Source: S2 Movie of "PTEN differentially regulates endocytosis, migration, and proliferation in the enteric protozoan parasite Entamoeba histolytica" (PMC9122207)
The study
The authors characterise EhPTEN1, one of six PTEN-like proteins of this amoeba. They tag it with GFP to see where it lies in living trophozoites (the motile, feeding stage), raise or silence its expression, and test movement, growth and several kinds of uptake.

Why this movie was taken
It is the control for the movies of GFP-EhPTEN1. The trophozoite (strain HM-1:IMSS cl6) carries the mock construct and makes GFP alone, not joined to EhPTEN1. Green is therefore free GFP. No prey cells are mentioned for this movie. Trophozoites were placed on a 3.5 cm glass-bottom dish and filmed live on a Zeiss LSM780 confocal microscope; the methods give a 63x oil objective for live imaging. Single panel, 167 frames; the time between frames is not stated and no clock is printed. Scale bar 10 µm.

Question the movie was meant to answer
How is GFP alone distributed in a moving trophozoite, including in any pseudopods it extends, as a comparison for the tagged protein?

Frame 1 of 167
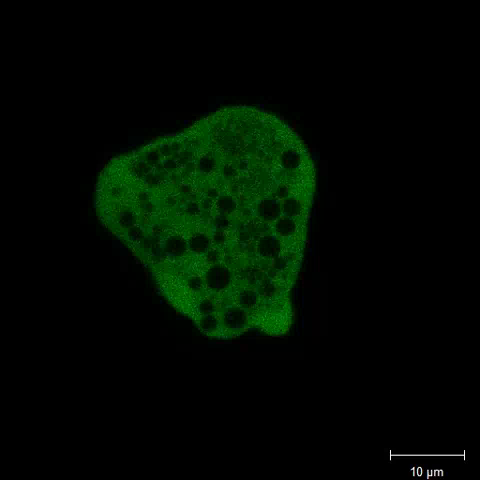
The trophozoite is a single crawling, feeding cell, here about 30 µm across. It normally moves by pushing out blunt pseudopods: cortical actomyosin contracts, pressure drives cytoplasm forward, and actin rebuilds the cortex beneath the advancing membrane. PTEN enzymes remove the 3-phosphate from PIP3, a membrane lipid that helps organise protrusion and uptake in other amoeboid cells. That is why the location of EhPTEN1 in pseudopods matters. This control asks what GFP shows without EhPTEN1 attached: a small soluble protein should simply fill whatever cytosol is accessible, so any extra signal in a protrusion has to be judged against that baseline.

At this moment free GFP fills the cytosol, with no distinct rim at the plasma membrane. It is excluded from dozens of round vacuoles, up to about 3 µm wide, probably endosomes, phagosomes and lysosomes of a cell that constantly takes up fluid and particles. The cell is polygonal with several blunt lobes. GFP is somewhat brighter in the small lobe at the lower end and along vacuole-poor margins, most simply because those regions hold more cytosol and fewer organelles per volume, although cell thickness within the optical section could contribute. The lobes may be extending or retracting pseudopods; one frame cannot give a direction of travel.

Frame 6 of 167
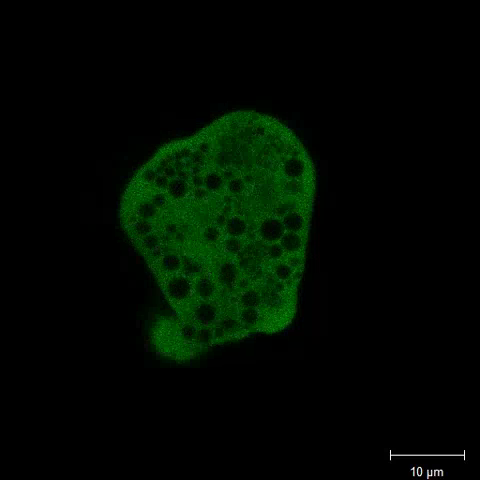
The trophozoite is putting out a new pseudopod at its lower left while the broad left lobe withdraws by about 3 µm, which settles that lobe as retracting. The pseudopod first shows as a faint, blurred patch beside the cell, then brightens and joins the body as a blunt bulge about 6–7 µm wide. It probably bulged out above or below the optical section and then entered it, so its apparent detachment does not mean a separate fragment.

Vacuoles throughout the body drift toward this end, one large one by about 5 µm, while the upper right margin barely moves. This fits cytoplasm flowing under pressure, probably from cortical actomyosin contraction around the retracting lobe, into a weakened patch of cortex.

GFP enters with the fluid and fills the protrusion without a visible rim. The pseudopod looks slightly brighter than the body, but it is nearly free of vacuoles, with small ones only at its base, so more cytosol per volume could explain this.

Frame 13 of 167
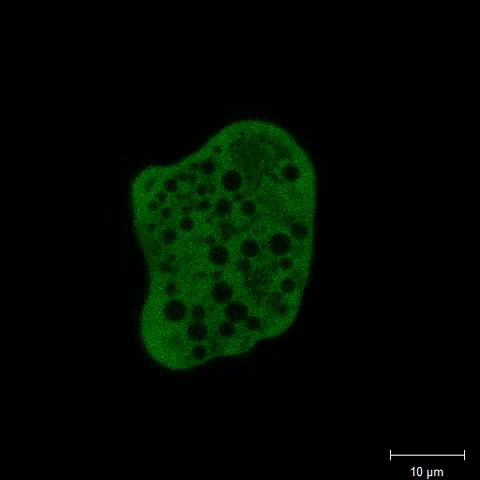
The trophozoite is turning its new pseudopod into a broad leading lobe. Cytoplasm keeps filling the protrusion, mostly early in the interval, and its narrow neck widens until pseudopod and body share one continuous outline; its edge also sharpens, supporting the idea that it bulged into the optical section. The margin between the two lower lobes then moves out by about 2 µm. At the opposite end the top withdraws by 1–1.5 µm, and vacuoles in between typically travel about 3 µm toward the lower end, a mid-cell one by more than 5 µm, as expected for pressure-driven flow with contraction probably at the rear.

Retraction is not uniform: midway, a small blunt bulge appears at the shoulder of the withdrawing left lobe, so the cortex probably yields there too. One large vacuole darkens into view gradually nearby, more likely drifting into the section than newly formed.

Vacuoles now reach into the pseudopod's base, while its tip stays almost clear. GFP still shows no rim, and the tip is only slightly brighter than vacuole-poor cytosol elsewhere.

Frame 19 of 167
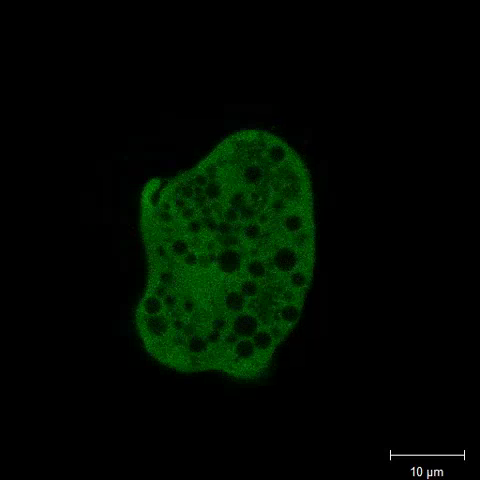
The trophozoite is switching its leading edge: the first pseudopod almost stops, while the cortex yields beside it and a second one bulges from the lower right. This begins as a faint haze beyond the margin, probably cytoplasm outside the optical section, then fills into a blunt lobe extending 3–4 µm. The top and left shoulder withdraw by 1–2 µm, and one central vacuole travels about 6 µm toward the new front, as expected if rear contraction still drives the flow.

In the retracting shoulder, a small oval space becomes a curved, GFP-free slit beneath a thin flap of cytosol. Slack membrane folding during retraction is the simplest explanation; a macropinocytic cup is possible, but closure and uptake are not seen.

Vacuoles have moved aside or out of focus in the lower body, leaving cytosol there about as bright as either pseudopod. This strengthens the view that free GFP brightness follows local cytosol content, without specific pseudopod enrichment.

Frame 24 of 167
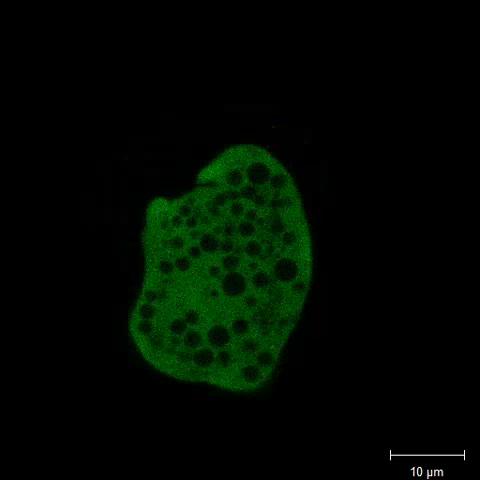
The trophozoite is joining its two lower pseudopods into one broad front. The indentation between them fills and the front advances 1–2 µm, while the top withdraws about 2 µm and the left shoulder about 2.5 µm. Vacuoles in the lower and central body travel about 3 µm toward the front, so pressure from a contracting rear still explains the flow best.

The slit in the left shoulder narrows and fades by mid-interval, leaving a blunt knob and no obvious new vacuole. This favours a fold flattening over fluid uptake, though it could have left the optical section.

Meanwhile, a bulge appears on the upper left flank and becomes an overhanging lip above a slit about 2–3 µm deep. Local cortical yielding or membrane buckling during retraction is likely; a macropinocytic cup remains possible, as no closure is seen.

Free GFP fills this vacuole-free lip evenly, without a rim. Even a small protrusion on a retracting flank can therefore look brighter than vacuole-rich cytoplasm, without specific recruitment.

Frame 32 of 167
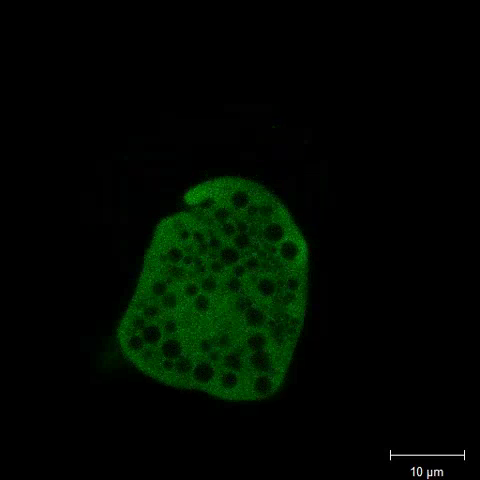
The trophozoite is retracting its rear faster than the visible front advances, and its cortex is probably yielding at a new site. The top withdraws about 4.5 µm, mostly early, while the lower edge gains only about 1.5 µm. Some of the displaced cytoplasm may go outside the optical section: as rear retraction slows, a faint haze appears beyond the lower left margin and strengthens, and that margin moves outward 1.5 µm. The two earlier pseudopods began this way, so a third is likely, though it has not yet joined the body in this section.

The left shoulder knob smooths away, as expected if it was slack membrane. The neighbouring lip instead persists as a blunt finger curling over the slit, whose inner end forms a small GFP-free pocket. This makes a macropinocytic cup somewhat more plausible, but sealing is not shown.

Free GFP fills the finger without a rim, looking as bright as or brighter than any part of the advancing front.

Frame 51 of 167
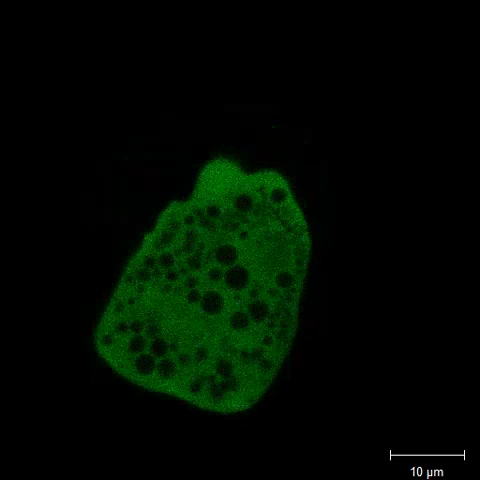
The trophozoite's rear has stopped retracting and become a second protruding end, so the cell stretches from about 30 to 34 µm. The top retreats briefly, then its cortex yields in sequence: two bright bulges swell quickly at the upper right and merge with the body, then a haze above them becomes a blunt lobe about 6 µm wide. This suggests blebbing, with membrane pushed off weakened cortex by internal pressure. A large vacuole near the top, first carried down, moves back up about 2 µm, so flow reverses locally.

The lower end still gains 2–3 µm, and vacuoles at the lower left keep drifting outward. The predicted third pseudopod has been absorbed into this front.

The curled finger flattens into the flank and its slit disappears; small vacuoles lie nearby, but none can be traced to it, so uptake remains unproven.

Free GFP is brightest in the fresh, vacuole-free bulges, without a rim. The right shoulder fades toward body brightness as it joins the body, supporting accessible cytosol over recruitment.

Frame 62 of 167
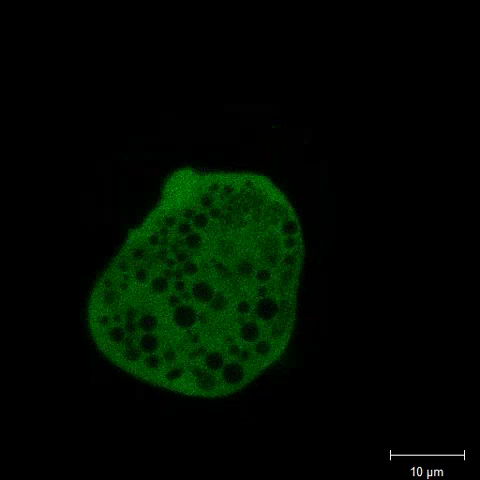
The trophozoite is losing its two-ended shape and rounding up, from about 34 to 31 µm long. Its lower end, the front until now, steadily pulls back about 2 µm. At the upper end the indentation between the two lobes fills as the lobes lower by about 1.5 µm, leaving a flat margin, while the lower left flank moves out about 1 µm. This suggests that the cortex is tightening at both ends with no dominant front, though some cytoplasm may have moved out of the section.

Late in the interval, a blunt bulge swells about 3 µm sideways into the notch beside the upper lobe, probably another bleb. Wrinkles on the neighbouring flank largely smooth out, so slack membrane may help cover it.

Small vacuoles enter the former upper lobe, whose free GFP dims toward body level, while the new vacuole-free bulge is now among the brightest regions and has no rim. Brightness again follows accessible cytosol. Large vacuoles fade in and out near the centre and lower edge, more likely crossing the section than forming or fusing.

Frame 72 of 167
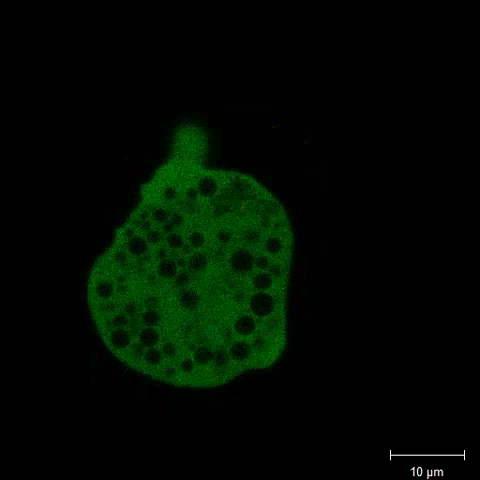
The trophozoite is ending its rounded pause and sending a new pseudopod from the former rear, while the old front withdraws about 1 µm and the right flank about 1.5 µm. As before, it first appears as a detached haze, then brightens and joins the body as a blunt finger about 5 µm wide and long. Its tip barely advances meanwhile, so much of it probably formed outside the section. A smaller lobe also fills at the lower right, so polarity is not settled.

The side bulge first widens across the upper left end, with vacuoles stopping at a sharp, curved inner border; vacuoles enter only at the end, as the finger connects. This supports blebbing: a remnant of old cortex probably held organelles back while GFP passed, then broke down.

Free GFP shows no rim in the finger, which stays dimmer than the widened bulge was. Even a new pseudopod therefore need not be the brightest region; partial overlap with the section may lower its signal.

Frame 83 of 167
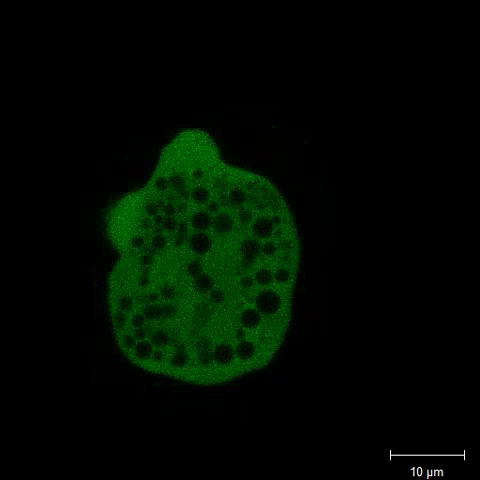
The trophozoite is settling its polarity toward the former rear, where two protrusions now compete, and mid-cell cytoplasm streams that way. A file of large vacuoles forms through the cell's middle and travels 5–6 µm toward the finger's base, then queues there, so the finger itself stays vacuole-free. The finger widens from about 5 to 8 µm, but its tip gains only about 0.7 µm, then falls back about 1 µm, so it fills mainly sideways. Meanwhile the lower left flank steadily withdraws 2–3 µm, nearby vacuoles shift inward, and the lower right lobe flattens away, which fits contraction there driving the stream.

From early in the interval, a second bulge grows on the wrinkled upper left flank, reaching about 8 µm along the margin and 2–3 µm outward. A crease separates it from the withdrawing flank, and the wrinkles there disappear, so slack membrane may cover it. Vacuoles stop at its inner border, which again suggests a bleb.

Free GFP fills both protrusions without a rim. The finger brightens as its outline sharpens, supporting partial overlap with the section as the reason it was dim. The bulge is at least as bright.

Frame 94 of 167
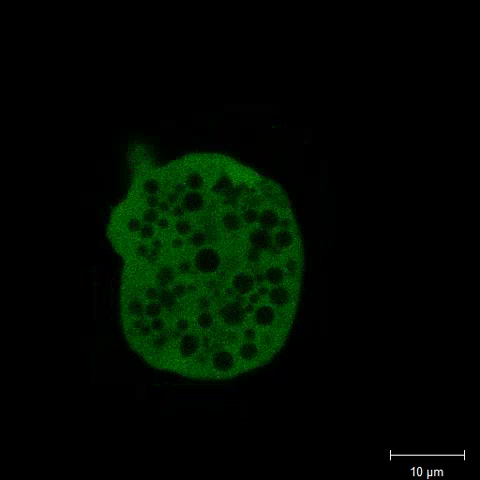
The trophozoite is giving up its finger and trying a new site beside it, so the former rear remains active but has not become a stable front. The finger's tip withdraws about 3 µm, mostly early, and flattens into a dome. Mid-cell vacuoles nevertheless keep drifting about 3 µm toward this end, so flow in the section still favours it. Meanwhile the side bulge swells about 1 µm, then falls back as vacuoles enter it, which suggests that its old inner cortex has broken down. As that bulge stalls, a haze appears between the two sites and becomes a narrow projection joined to the body, probably another pseudopod, only partly in the section.

Beneath the opposite shoulder, an angular GFP-free space widens to about 6 µm, then shrinks into smaller patches. Vacuoles squeezed together or an infolded membrane could produce it; no opening or closure shows uptake.

Free GFP still shows no rim. The bulge loses only part of its excess as vacuoles enter: its average falls by about a sixth, and its clear cytosol stays slightly brighter than clear cytosol in the body. The new projection is dim, whereas the vacuole-poor strip outside the angular space, not an advancing tip, is among the brightest regions.

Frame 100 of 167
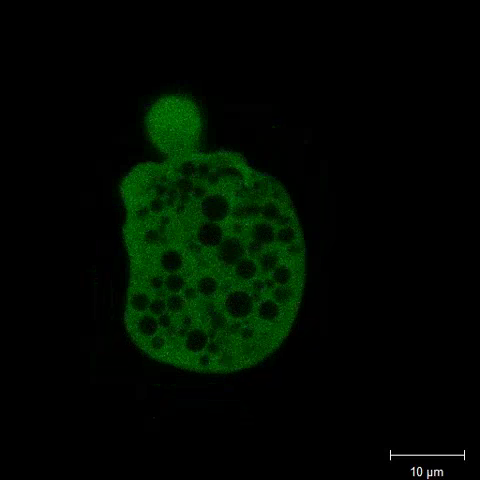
The trophozoite abandons its narrow projection and expels a large, probably bleb-like pseudopod just beside it, its boldest protrusion yet at the former rear. The projection's tip withdraws about 2 µm and broadens into a blunt shoulder, while the side bulge flattens by about 2 µm. A detached haze appears beyond the neighbouring margin, brightens and rounds up within a few frames, and finally joins the body by a neck, making a bulb about 8 µm wide and long. Much of it probably inflated outside the section. The lower end withdraws nearly 1 µm and a large central vacuole moves 3–4 µm toward the bulb, fitting pressure-driven flow.

The angular space becomes a curved slit beside an inward tongue of cytosol. This favours a fold or squeezed vacuoles, but uptake remains unproven.

Free GFP fills the bulb evenly, without a rim, and makes it the brightest region, brighter even than the vacuole-poor shoulder. Vacuoles stop at its base, so fewer organelles, perhaps with greater depth in the section, can mimic pseudopod enrichment.

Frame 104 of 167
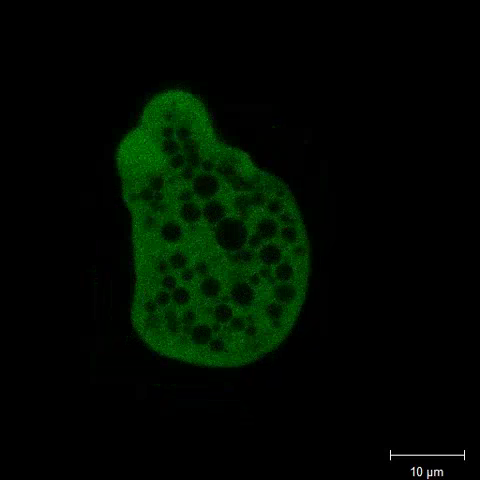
The trophozoite is converting its bulb into a working pseudopod, with vacuole-rich cytoplasm following the GFP-filled fluid that first inflated it. The neck widens, then small vacuoles enter abruptly and line up toward the tip, which advances only about 0.6 µm. Whatever held them at the base, probably remnant cortex or simply the narrow neck, has given way. Vacuoles just behind travel 3–4 µm forward but those near the lower end only about 1 µm, while that end and the lower left flank withdraw nearly 1 µm, supporting pressure-driven flow toward one front. A vacuole over 4 µm wide, at first a faint blurred patch, darkens and sharpens mid-cell, more likely drifting into the section than newly formed.

As vacuoles enter the bulb, the neighbouring side bulge suddenly reinflates into the notch, probably as a second bleb, about 6 µm wide and sharply vacuole-free.

The curved slit breaks up into small GFP-free patches, favouring squeezed vacuoles or a collapsing fold; uptake remains unproven.

Free GFP dims in the bulb as vacuoles arrive, and the new bulge becomes brightest, without a rim. Brightness thus largely tracks accessible cytosol even within one pseudopod.

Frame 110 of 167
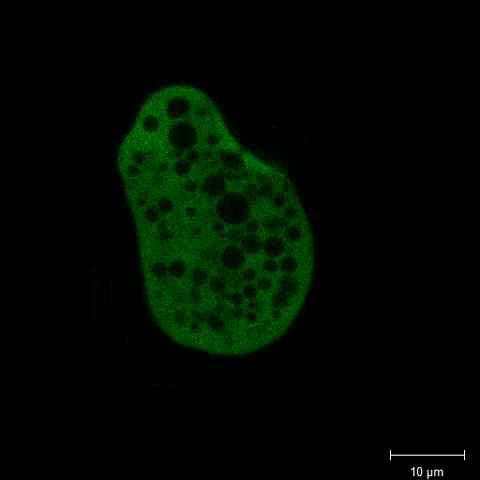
The trophozoite has committed to its former rear as the front, merging separate blebs into one broad pseudopod while the opposite end contracts. Its tip advances only about 0.5 µm, but the notch beside the right shoulder fills. The lower end withdraws steadily by nearly 2 µm and the lower left flank by 2–3 µm.

Vacuoles show the forward flow: one about 3 µm wide travels some 7 µm through the widening neck into the pseudopod, whereas the largest, mid-cell, moves about 3.5 µm. Faster movement towards the front fits pressurised cytoplasm funnelling through the neck, with contraction probably at the rear. Another vacuole near the tip elongates, then looks round and larger; fusion is possible, but so is a shift through the section.

The side bulge holds vacuoles out until late, then admits small ones as it flattens, repeating the bleb-to-pseudopod sequence.

Free GFP averaged over the pseudopod falls by about a quarter, to only 1.2 times the body, chiefly because vacuoles displace it. The clear gaps dim much less, in the bulge as well, and stay 1.2–1.3 times as bright as clear cytosol in the body. Visible vacuoles therefore explain most of the dimming, but unseen small organelles or depth in the section probably add to the remaining excess. There is no rim.

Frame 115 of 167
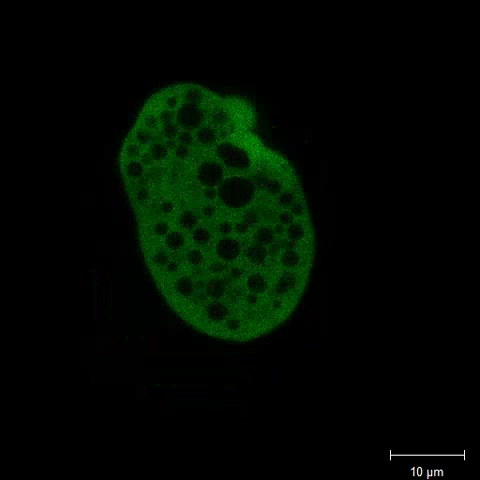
The trophozoite keeps its new front but widens it sideways, as its cortex yields in the remaining notch. A small bulge rises there first; then a larger, hazy-edged one swells abruptly between it and the pseudopod, about 4–5 µm across, and connects with both. The pseudopod tip gains only about 0.2–0.4 µm, while the lower end withdraws nearly 2 µm and the lower left flank up to 3 µm, so rear contraction probably drives this bleb-like inflation.

Vacuoles behind move 2–3 µm forward, and small ones crowd the pseudopod; those near its tip slow as it stalls. Beneath the notch, a vacuole becomes a smooth oval about 5 µm long, parallel to the margin. Compression between flowing cytoplasm and a stiffer layer, perhaps remnant cortex, could flatten it; fusion or a shift through the section could add to its size.

Free GFP is brightest in the vacuole-free bulges and adjoining shoulder strip, without a rim, whereas the vacuole-filled pseudopod matches the body on average. The strip reaches about 1.6 times the clearest cytosol deep in the body, the largest contrast so far. Visible vacuoles cannot account for all of that, because both regions lack them; smaller organelles excluded from fresh bulges, or a thicker layer within the section, are likelier than recruitment of a soluble protein.

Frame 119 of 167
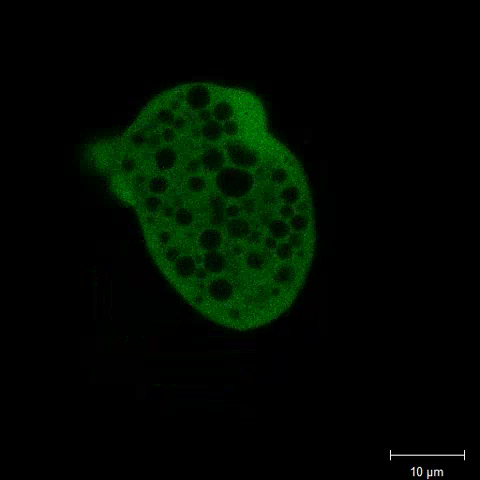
The trophozoite now opens a second outlet on the left side of its front, and internal flow swings toward it. A faint detached haze appears beside that flank, strengthens and joins the body as a blurred pseudopod about 5 µm long. Only as it connects does a smaller bulge swell abruptly just below it. The cortex has probably yielded at two adjacent sites, and much of the larger protrusion may lie outside the section.

Vacuoles streaming up the left side travel about 8 µm, speeding up and veering toward the new site, whereas the largest, mid-cell, moves just over 1 µm. The lower end withdraws about 1.5 µm while the old tip stays put, so rear contraction probably feeds this sideways opening.

At the opposite shoulder, the two bulges merge into the front as one broad lobe. The oval vacuole beneath persists but blurs, perhaps leaving the section.

Free GFP remains brightest in that lobe's vacuole-free edge and the small bulge, without a rim. The new pseudopod is dim, so fresh protrusion alone does not raise the signal.

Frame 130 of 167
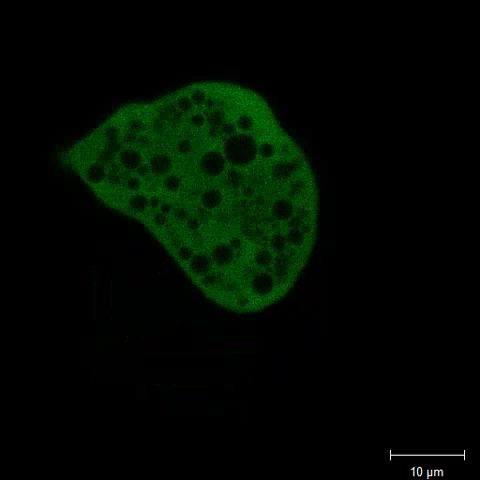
The trophozoite turns its left outlet into a broad second front, so it becomes wedge-shaped with a concave flank behind. The pseudopod, first blurred, sharpens and absorbs the small bulge beside it, supporting partial overlap with the section. Its notch with the older front fills as vacuoles follow. Its tip gains nearly 2 µm while slowing, then narrows to a point with a faint haze beyond, probably another protrusion starting outside the section.

The lower end withdraws about 2 µm and the lower left flank about 3 µm, while the older front barely advances. The largest vacuole moves steadily nearly 5 µm toward that older front, so flow is divided rather than wholly diverted left; rear contraction probably feeds both. This vacuole looks narrower midway, then wide and round again, as if it dipped through the section.

Near the rear, a mottled patch gives way to a distinct vacuole, by drift into the section or coalescence.

Free GFP in the vacuole-filled left pseudopod nearly matches the body, without a rim. The right lobe loses much of its excess brightness as its outline smooths, so even pronounced pseudopod brightness is transient here.

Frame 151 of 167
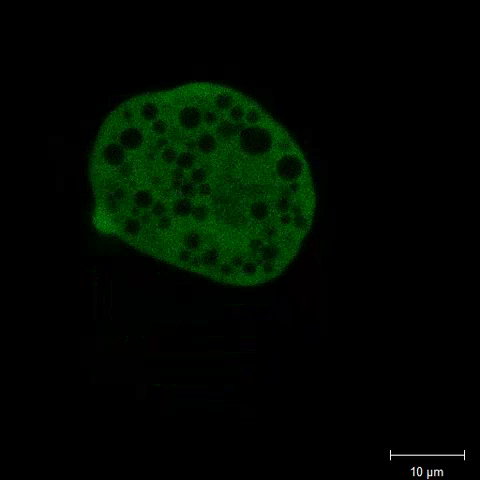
The trophozoite gives up its left outlet as a pointed front and rounds up from about 34 to 31 µm across, then yields again at a new spot. The haze noted earlier does become a vacuole-free, blunt finger, which advances about 2 µm, then steadily withdraws 5–6 µm. Meanwhile a shoulder bulges just below it and the concave flank fills until convex. Left-side vacuoles barely move during the later retraction, so the finger's cytoplasm probably spreads into the neighbouring flank instead of surging back through the body.

The lower end still withdraws steadily, about 3.5 µm, but the older front stays put and the largest vacuole stops after an early 2 µm drift. Rear contraction now seems to feed the left flank most. At the end, a bulge about 3 µm wide swells abruptly at its lower corner with haze beyond, probably another bleb.

Free GFP brightens the finger's clear tip, fades as it retracts, and is then brightest in the new bulge, without a rim.

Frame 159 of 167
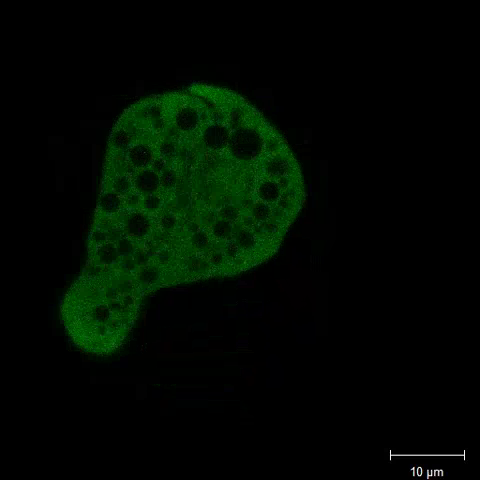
The trophozoite commits to its lower left corner, inflating its largest pseudopod yet and stretching from about 32 to 41 µm. The small bulge first broadens into a blunt corner; then haze beyond it becomes a bright, separate-looking bulb within a frame, joining the body soon after and reaching about 10 µm wide and long. As before, it probably inflated outside the section. Vacuoles soon stream through its wide neck, some by about 2 µm in one frame, while the tip gains about 1.6 µm. The right margin, lower end and left shoulder withdraw 1–2 µm, consistent with rear contraction driving fluid through yielding cortex.

At the abandoned older front, a curved slit lengthens to about 4 µm beneath a vacuole-free flap and opens at the margin. Slack membrane folding is likeliest; no uptake is seen.

A GFP-filled disc about 6–7 µm wide with a dim, crescent-shaped border appears mid-cell, probably the nucleus, which free GFP can enter by diffusion. In this amoeba the nucleolus lies at the nuclear periphery (PMC4712492), so dense peripheral material could make the border dim.

Free GFP in the bulb dims on average as vacuoles enter but stays bright in its clear tip, without a rim. The vacuole-free flap, on a front that is no longer advancing, is just as bright.

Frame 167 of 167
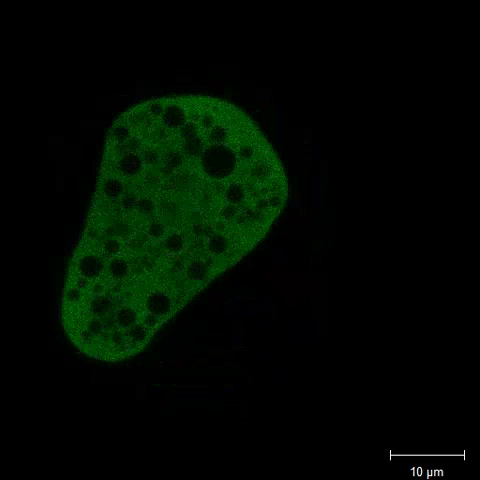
The trophozoite converts the bulb into a broad, working front and draws the body in behind it. The tip gains about 1 µm early, then stalls, while the neck widens and the concave flank straightens, making the cell a smooth wedge. The former right side withdraws about 2 µm, continuing after the tip stops, and the top about 1.5 µm. The largest vacuole moves over 4 µm toward the new front, as expected if rear contraction drives cytoplasm forward, now into widening.

At the retracting top, the slit closes at the margin, leaving a small GFP-free pocket that fades without becoming a traceable vacuole. This fits a fold smoothing out, though uptake outside the section cannot be excluded. The probable nucleus also loses its outline, likely by leaving focus.

Vacuoles crowd the pseudopod and its average GFP signal falls almost to that of the body, leaving a modestly bright clear edge, matched by the vacuole-poor retracting margin. Free GFP brightness here again largely follows accessible cytosol, without a rim, but both clear margins stay about 1.2 times as bright as clear cytosol inside the cell; claims of EhPTEN1 enrichment must exceed that kind of baseline.

